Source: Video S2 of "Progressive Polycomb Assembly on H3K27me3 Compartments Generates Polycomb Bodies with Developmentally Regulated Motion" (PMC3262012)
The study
The authors image Polycomb group proteins, which keep developmental genes silenced, in nuclei of Drosophila embryos. They follow the nuclear foci these proteins form (PC bodies), and chromatin, at several stages of embryogenesis.

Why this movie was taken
It is the longer-duration recording of PC bodies, complementing 15 s movies with faster sampling. Living, otherwise untreated embryos express the fusion protein PC-GFP (shown in grey; brighter means more Polycomb protein). Local bright spots inside a nucleus are PC bodies; the weaker signal is PC-GFP in the rest of the nucleus. Epidermal cells in the anterior part of the embryo were filmed by confocal microscopy: one volume about 3 µm thick (6 sections, 0.5 µm apart) every 3 s for 3 min. The file covers embryos at stages 5, 11 and 15; a title card opens it. The order of the clips, whether they are projections, and the playback speed are not certain. Original pixels were 70 nm; no scale bar or clock is visible in the frames checked.

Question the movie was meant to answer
How, if at all, do PC bodies change position within the nucleus over 3 min at each stage?

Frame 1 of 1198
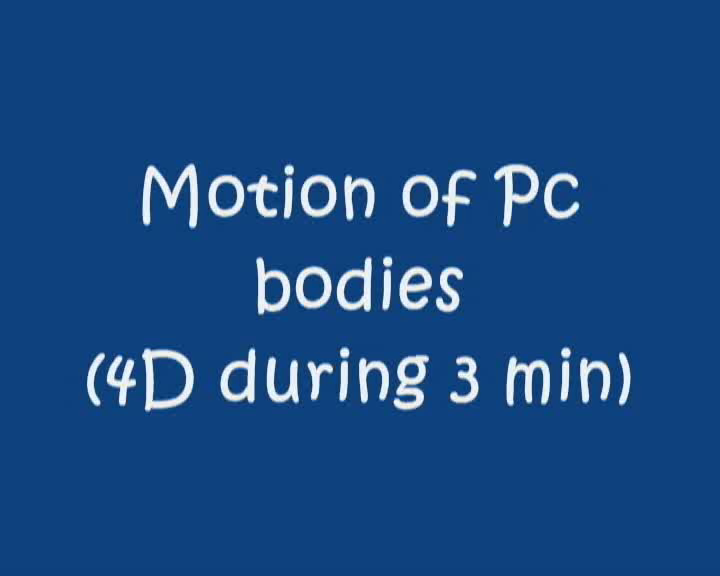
The system is the interphase nucleus of an epidermal cell in the living Drosophila embryo, where Polycomb keeps developmental genes such as the Hox clusters silent. Polycomb is a subunit of the PRC1 complex, and its chromodomain binds histone H3 trimethylated on lysine 27, the mark written by PRC2. Where many Polycomb molecules gather on target chromatin, PC-GFP should appear as a bright PC body; the weaker nuclear signal comes from protein that is diffusing or bound more sparsely. From other work, Polycomb exchanges between these pools within seconds to minutes, so a body can persist while its molecules turn over. Its movement therefore mostly reports the chromatin it sits on, which is jostled by thermal and ATP-dependent forces and held back by the polymer's own connections and by nuclear attachments.

The experiment asks how far PC bodies travel in 3 min, and whether that freedom changes between stage 5, when the blastoderm is cellularising, and stages 11 and 15, as epidermal cells differentiate. Tighter confinement with age would be a reasonable guess, but whole-nucleus drift must be separated from motion inside it.

Only the title card, announcing 4D imaging over 3 min, is shown, so no nucleus can yet be assessed.

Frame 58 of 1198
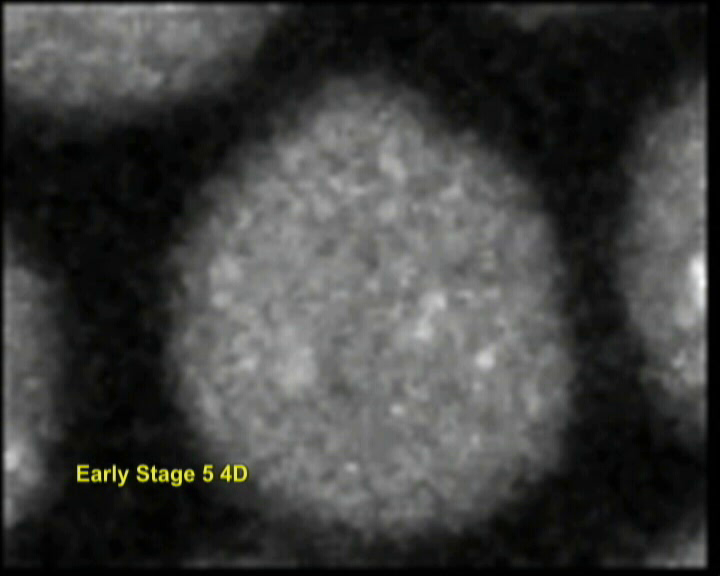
At early stage 5, the nucleus holds most of its Polycomb in a dispersed pool, with little gathered into PC bodies. PC-GFP fills the central nucleus almost evenly while the surrounding cytoplasm stays dark, so the protein is imported and retained, and the nucleus is in interphase. Only a few foci rise above the grain: a compact spot and a nearby elongated pair to one side of the centre, and a more diffuse patch opposite. The finest speckle may be detector noise. Neighbouring nuclei, partly in view, each hold a brighter focus, so stronger clusters already exist at this stage.

Strictly, this is a blastoderm nucleus, not yet an epidermal one. In other work, H3K27me3 is still building up early in cycle 14, as zygotic transcription surges, so sparse binding sites probably explain the weak foci. Weakly held bodies on open chromatin might move more freely, but one time point cannot show motion.

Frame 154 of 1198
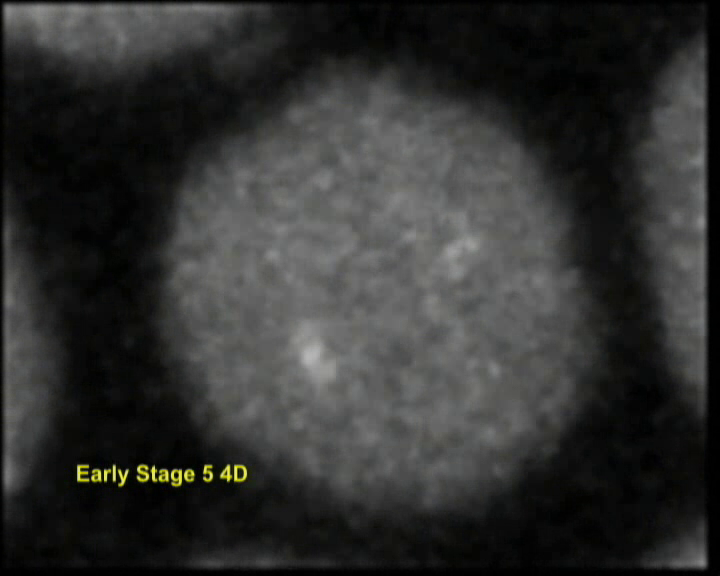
The early stage 5 nucleus keeps two regions of Polycomb enrichment, on opposite sides of its interior, and a third shows up now and then toward the pointed end, where for a few seconds it is the brightest of all. All three are unstable in shape, brightness and position, sharpening and blurring repeatedly: the one now brightest was at first a diffuse patch, while the opposite one was for a time the sharpest and ends as a loose group of spots. Positions shift by roughly a tenth of the nuclear diameter without steady direction, and the two lasting regions sit about a quarter farther apart after the first seconds, as expected of loosely tethered chromatin, although bodies moving in depth or splitting could look the same, and identities are uncertain.

The nucleus itself also changes, its outline going from pointed to rounder, so part of this motion belongs to the whole nucleus. In other work, microtubules deform the nuclear envelope during cellularisation and stir the chromatin, a plausible contributor here. PC-GFP stays nuclear, so interphase continues; the general dimming is smooth, which fits bleaching better than Polycomb loss.

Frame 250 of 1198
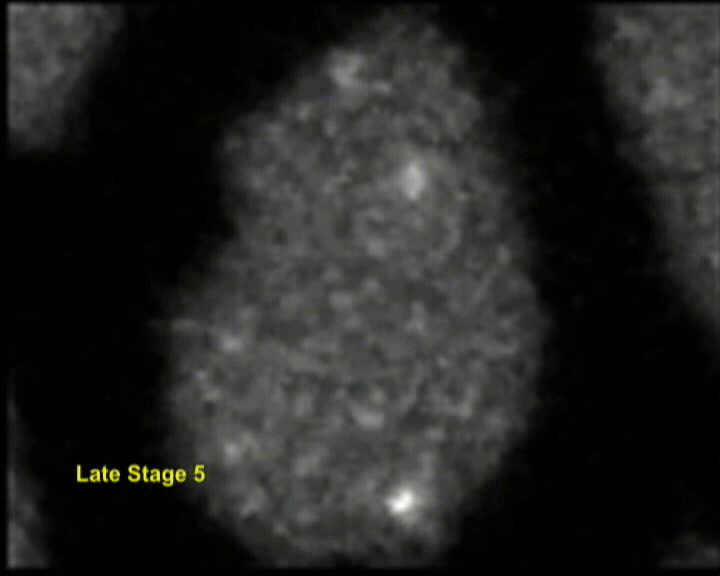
By late stage 5, Polycomb has gathered into several distinct PC bodies in the nucleus now shown: a very bright one near one end, two others toward the opposite end and weaker clusters near the edge. This is a cut to a different nucleus, so the bodies were not seen forming, and display scaling may exaggerate the contrast. In other work, H3K27 methylation and Polycomb complexes first accumulate in cycle 14 [PMC9816875], which would explain firmer clustering.

Before the cut, the early nucleus was left with one persistent region of enrichment. It spread and condensed several times and was a single compact spot at the end, having wandered about a tenth of the nuclear diameter. The opposite cluster showed clearly once more, then became indistinguishable from the grain, by loss from focus or by dispersal.

The early nucleus kept changing shape, and the late one is elongated and notched. In other work, microtubules and the lamina protein Kugelkern reshape nuclei during cellularisation, so envelope deformation probably still contributes to body movement.

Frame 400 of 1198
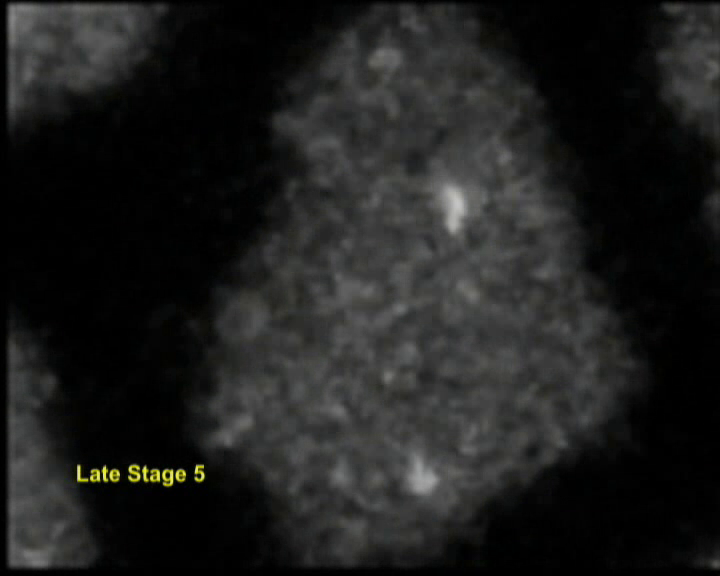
The late stage 5 nucleus keeps two prominent PC bodies throughout, while the chromatin carrying them moves substantially within it. Part of the movement is shared, since this nucleus and its neighbours drift together. The spacing between the two bodies, which drift cannot alter, nevertheless shrinks by nearly a quarter within about 20 s, then partly recovers and fluctuates without steady approach, as expected if the bodies wander on tethered chromatin. The line joining them also swings about 10° one way, about 20° back and then returns, while the nuclear outline turns by less than 10° and not in step, so the bodies are moving inside the nucleus and are not just carried by it.

The body near the broad end also changes form: the bright spot gives way to two spots, then an elongated cluster, then a compact body again, with later variation. Polycomb-bound loci may be separating and reassociating, although movement in depth or mistaken identity could look similar. The other main body alternates between compact and stretched, while the weaker cluster at the narrow end comes and goes.

The broad end becomes angular, so envelope deformation probably still contributes to the changing spacing. The persistent main bodies suggest firmer Polycomb clustering than in the early nucleus, but not immobility.

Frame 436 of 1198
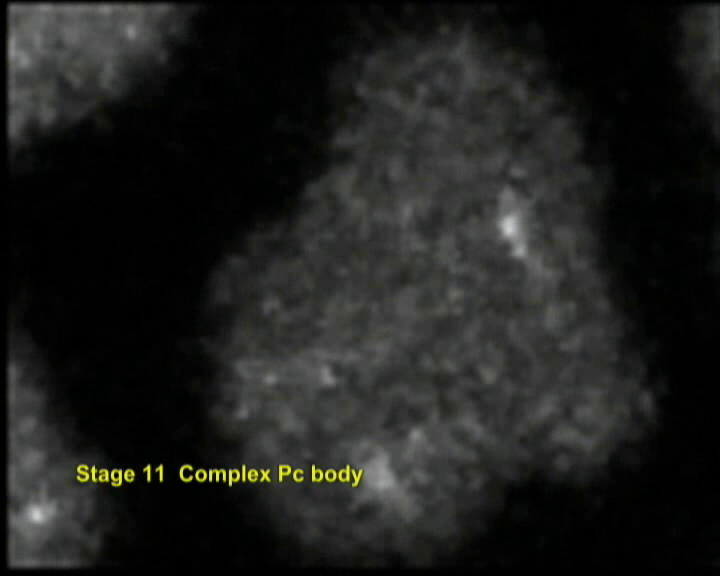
The two main PC bodies in the late stage 5 nucleus swing round each other again, while the nucleus itself turns only slightly. The caption has changed to stage 11, but nuclear shape and neighbours are continuous with what came before, so this is still the same nucleus, not evidence of stage 11 behaviour. Over the interval, about 35 s, the line joining the two bodies swings by about 20°. The nuclear outline turns in the same sense but by less than 10°, so whole-nucleus rotation, perhaps driven by the microtubules around the nucleus, can account for at most about half of the swing. The rest must come from chromatin moving inside the nucleus, or from tilt in depth.

The spacing also dips twice, the first time by about a fifth within about 10 s, and recovers with little net change, which rotation in the imaging plane cannot explain. The body in the narrower half stretches into two lobes, rounds up into one bright spot, then elongates again. Its Polycomb-bound segments probably stay linked while shifting against one another, although depth changes could mimic this.

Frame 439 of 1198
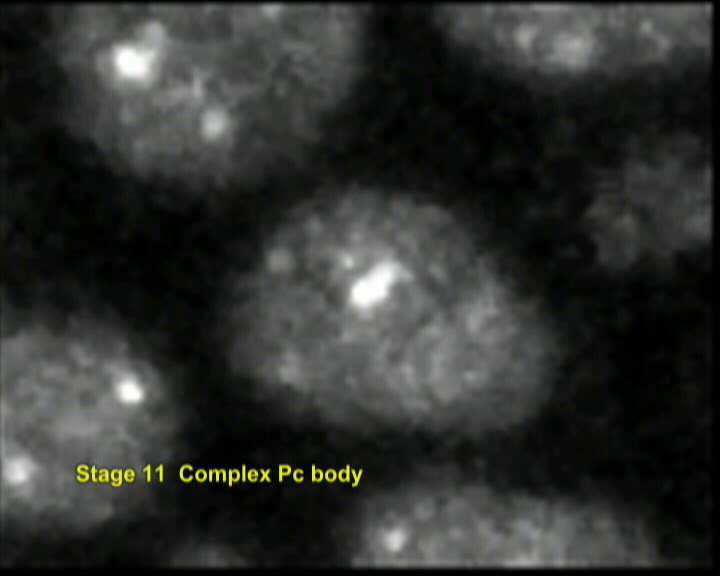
By stage 11, Polycomb is concentrated in strong PC bodies set against a weaker nucleoplasmic pool. This is a cut to different cells, so neither the gathering nor the smaller-looking nuclei were seen developing, and scale and display contrast may differ between clips. The central nucleus, rounded and in interphase, holds one dominant elongated body with a thick end and a thinner extension, plus a small spot beside it and a fainter one near the nuclear edge. Neighbouring nuclei also carry one or two bright bodies, so strong clustering is not peculiar to this cell.

The caption calls this a complex PC body, probably meaning several Polycomb-bound chromatin segments held together. In other work, homologous loci pair more as embryos age, and the two Hox clusters can associate in head cells where both are silent; either could build such a body, but PC-GFP cannot identify the loci. Its mobility cannot be judged yet.

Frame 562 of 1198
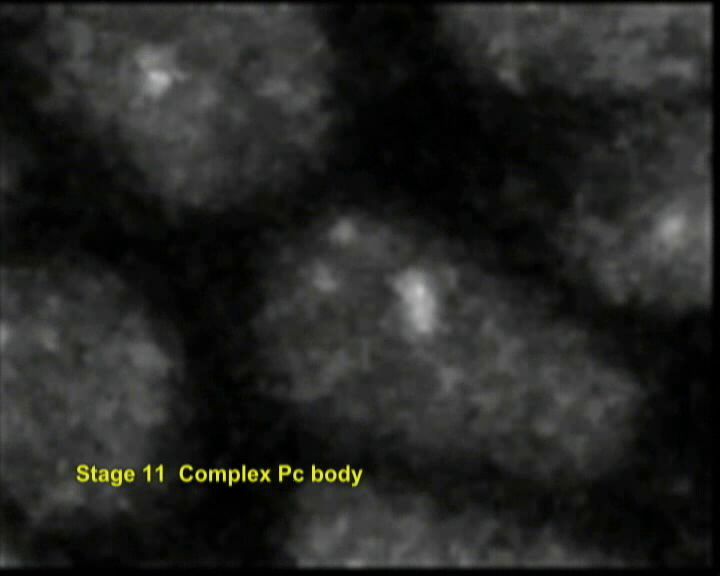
At stage 11, the complex PC body persists as one assembly but keeps reshaping and turning, while staying in the same part of the nucleus. The body begins thick and oblique, flattens into a bar, tilts back, becomes a bright head with a fainter tail, then a loose cluster of lobes, and ends elongated in nearly a new direction. These swings reach tens of degrees and reverse. The nucleus's own axis tilts far less, so Polycomb-bound segments are probably shifting against one another while remaining linked, although tumbling in depth would look similar.

The small satellite beside it behaves as a separate body. Its distance from the complex body roughly doubles over the first minute, falls back as the two come close again, then doubles once more as the satellite settles near the envelope. The two therefore move independently, without merging, although the satellite fades at times and its identity is probable, not certain.

Relative to the nuclear outline, the complex body wanders only a little over a tenth of the nuclear length, suggesting tethered chromatin. The nucleus meanwhile lengthens and drifts, perhaps as its cell changes shape. Bodies and nucleoplasm dim together, pointing to bleaching or focus rather than dissolution.

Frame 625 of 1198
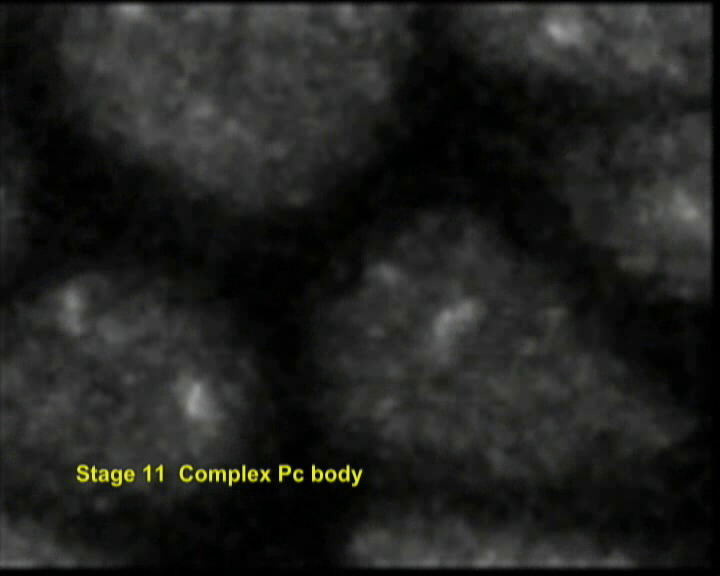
At stage 11, the complex PC body remains a single assembly but holds no fixed shape or orientation. It starts as an upright rod, spreads into a faint crosswise streak, gathers, becomes a diffuse patch, then forms a rod again that tilts and bends. Linked Polycomb-bound segments probably flex and tumble, though changes in depth contribute.

The satellite stays near the envelope and fades late. If it is the same body throughout, its distance from the complex body first grows by about half, then falls slightly below the starting value, so the two wander without any sign of merging. The nucleus itself changes from elongated to nearly triangular while shifting, so deformation contributes.

Neighbours behave similarly: one body opens into a branched cluster and recompacts before leaving view, while in another nucleus two bodies draw together, then separate as the line between them swings about 30°. The fluctuating shape is therefore not peculiar to the central nucleus. Nuclei also shift relative to one another, probably because their cells are moving.

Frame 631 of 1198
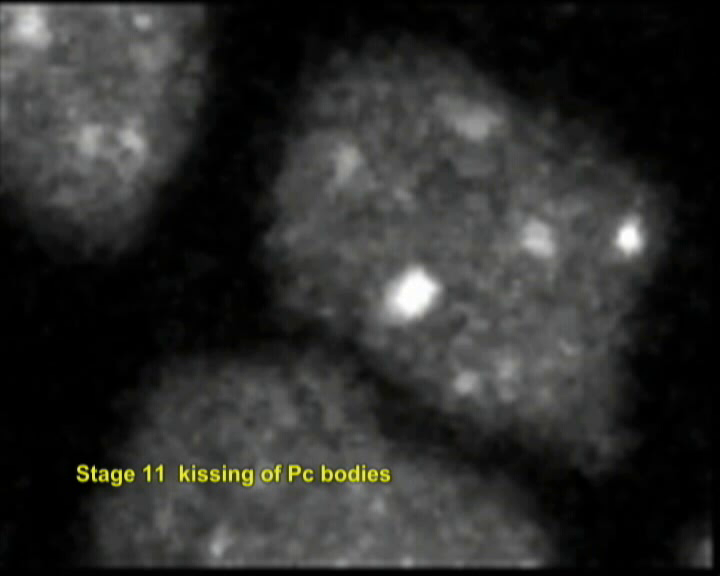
At stage 11, this nucleus distributes its concentrated Polycomb among several separate PC bodies of very unequal strength. The view has cut to different cells, so none of these bodies was seen forming. One large, intense body lies near one side and a compact bright one lies close to the opposite envelope. A weaker body sits between them, about a quarter of the nuclear width from the envelope one, and several fainter patches lie elsewhere. The largest probably gathers more Polycomb-bound chromatin, perhaps from several loci, though depth and display contrast also affect brightness.

The caption announces kissing, meaning transient contact between bodies. In other work, silent Hox clusters can associate over long distances in head nuclei, so contact could bring distant Polycomb targets together, but chance encounters of wandering chromatin are also possible. The bodies are still apart and do not visibly move after the cut, so it is unclear which will meet. Overlap in depth could mimic contact; shared motion afterwards would argue for a real link.

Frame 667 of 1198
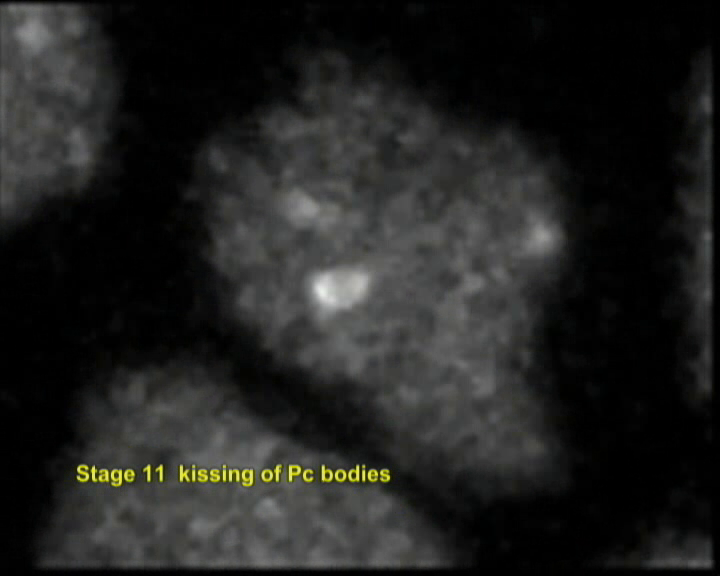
The strongest PC body and a weaker one on the same side of the nucleus now draw closer, making them the likeliest pair to kiss, although a gap still separates them. Their spacing falls by about 40%, fitfully, with its minimum just before the present moment and a slight rebound since. Shared drift with the neighbours cannot account for this, but nuclear deformation could: the envelope becomes pointed at one end and indented along one side. By contrast, the body at the opposite envelope keeps its peripheral place and comes only about a tenth closer, perhaps because its chromatin is anchored there.

The strongest body itself opens from a compact mass into two joined lobes, then a rod, then a crosswise crescent, so it probably holds several linked Polycomb-bound segments. The intermediate body breaks into faint spots and disappears early, without visibly meeting another; a lower pair brightens briefly, then fades. Movement in depth, with some bleaching, explains these losses more readily than release of Polycomb from all of them.

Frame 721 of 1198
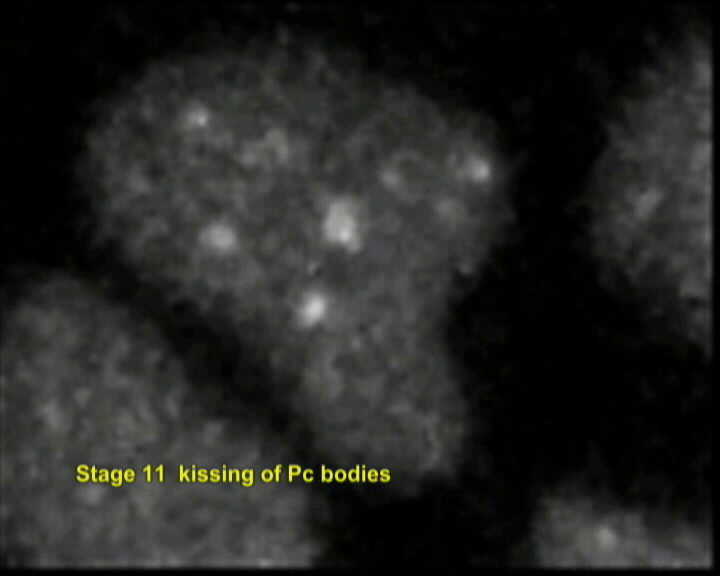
The pair I thought likeliest to kiss moves apart instead: within about 15 s the weaker body's distance from the strongest grows by about half, then that body can no longer be identified, so the approach was only a fluctuation. A different encounter now develops. A compact Polycomb focus appears beside the envelope body, probably arriving from another depth since it sharpens abruptly, then opens into a diffuse crescent and recompacts nearer the nuclear centre, its distance from the envelope body growing by nearly half.

The main body on the opposite side meanwhile opens into a ragged cluster and resolves into two separate foci, one of which seems to regather most of the Polycomb for a moment before both become similar and weaker. Linked segments have probably come apart, although depth changes could look the same. The central focus ends about half as far from one of these two as it had been from the main body, and about a third closer to the other, but still with a clear gap, so contact is not shown.

The nucleus also broadens and its indentation deepens, so envelope deformation or tilt may carry chromatin together. The envelope body nevertheless stays peripheral throughout, which supports local anchoring there.

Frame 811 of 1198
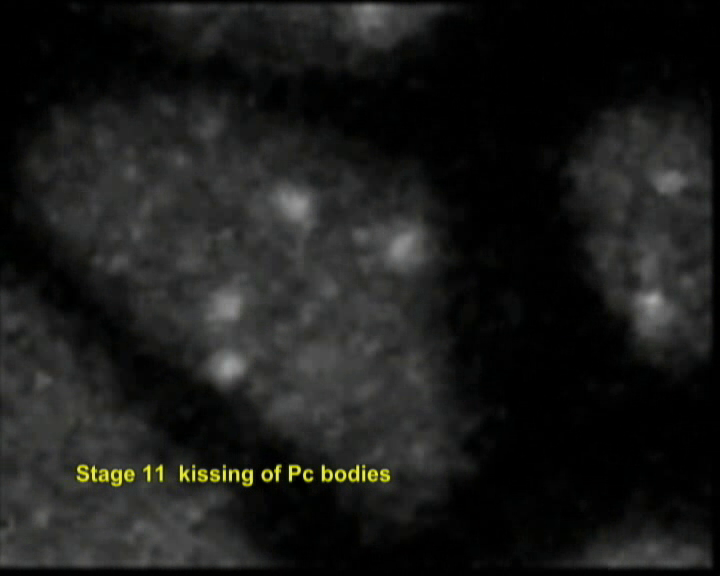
Two PC bodies on the side of the nucleus opposite the envelope body now meet, the clearest candidate for a kiss: both arose where the main body had been. Their spacing falls fitfully, by about 60% overall, and the last approach takes only one or two volumes, about 3–6 s. They then touch side by side, fuse into a single body that changes from broad to rod-like, and separate again after about 15–20 s, to about half the original distance. While they are together the joint signal is at least as bright as the two bodies just before, so neither has simply left focus; overlap in depth could still mimic contact.

The pair separates along a line nearly perpendicular to the one it met on, while the nucleus turns far less, so the bodies probably turned about each other or exchanged segments, and any link was brief.

The more central body is not the partner I expected: it approaches the new focus midway, then moves away, fades and reappears. The indentation smooths out, so envelope deformation may have helped the approach, but the envelope body stays peripheral, consistent with anchoring.

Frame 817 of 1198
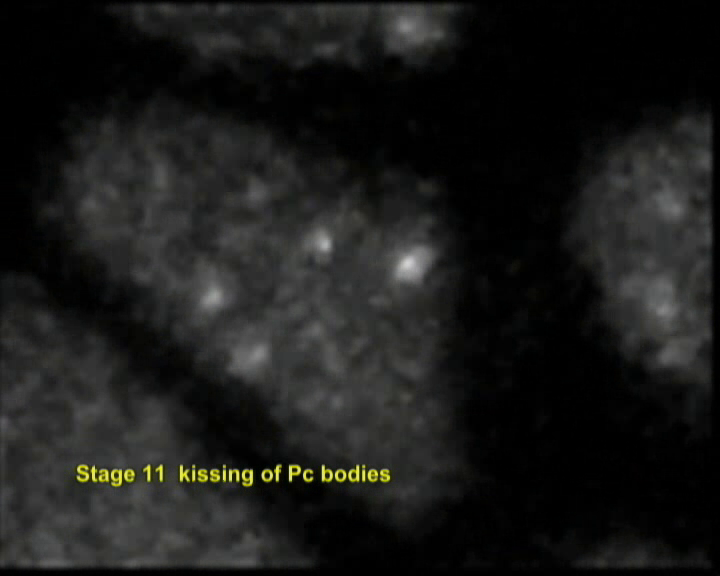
The two PC bodies that had come close enough to be a possible kiss stay separate, so any link between them was not lasting. In these few seconds their spacing first grows by about half, then drops back in one step to about a quarter above its starting value, while the line joining them turns by about 30°. One partner jumps away from the other, elongates into an oval and then recompacts. The second starts compact, then broadens and dims. Linked Polycomb-bound segments probably loosen and regather as local chromatin moves, although depth changes could also contribute.

The central body meanwhile shrinks to a small spot and comes about a fifth closer to the envelope body, with a clear gap remaining. The nucleus retracts at its blunt end and shifts, so deformation probably contributes to these changes. The envelope body becomes brighter and more compact yet stays peripheral, again consistent with anchoring.

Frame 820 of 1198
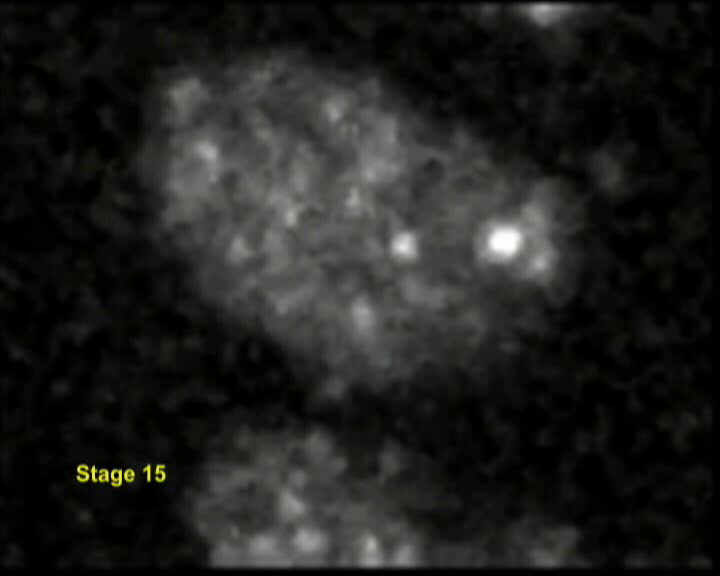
By stage 15, this epidermal nucleus concentrates Polycomb in one dominant, round PC body near its narrower end. A smaller compact body lies about a fifth of the nuclear length away toward the centre, and many weak foci stand out from the nucleoplasm. The view has cut to different cells, so the stage 11 bodies neither merged nor moved into this arrangement. The grainy cytoplasm suggests that display gain was raised, so brightness cannot show whether Polycomb has become more concentrated since stage 11.

In other work, most epidermal cells have stopped dividing by this stage and are differentiating, so Polycomb-bound chromatin has had longer without mitotic disruption to compact and associate. The dominant body could therefore hold several target loci, while the weak foci probably mark smaller ones. If chromatin has become more constrained, the spacing between the two compact bodies should fluctuate less than at stage 11; with no motion yet seen after the cut, that remains untested.

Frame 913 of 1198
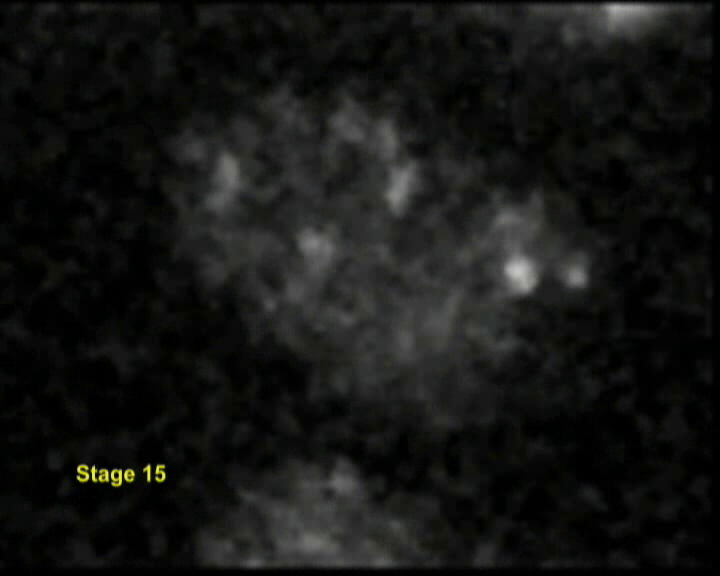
Stage 15 Polycomb chromatin looks more confined than at stage 11, though still mobile. The dominant PC body stays near the narrower end of the nucleus throughout, wandering less than about a tenth of the nuclear length, without steady direction. It flattens from round to oval, spreads and dims, then recompacts, so its Polycomb-bound segments probably still flex together, although changes in depth could contribute.

The smaller, central body fades early to a weak patch. If the faint patch seen intermittently afterwards is the same chromatin, its distance from the dominant body varies by only about a fifth, against 40–60% for some stage 11 pairs; it is finally lost, so this supports tighter constraint only tentatively.

A compact spot sharpens between the dominant body and the nuclear tip, where a weak spot lay earlier, so it more likely came into focus than split off. Nucleoplasm dims along with the bodies, suggesting bleaching. The envelope keeps its tapered shape, so deformation probably adds less motion here.

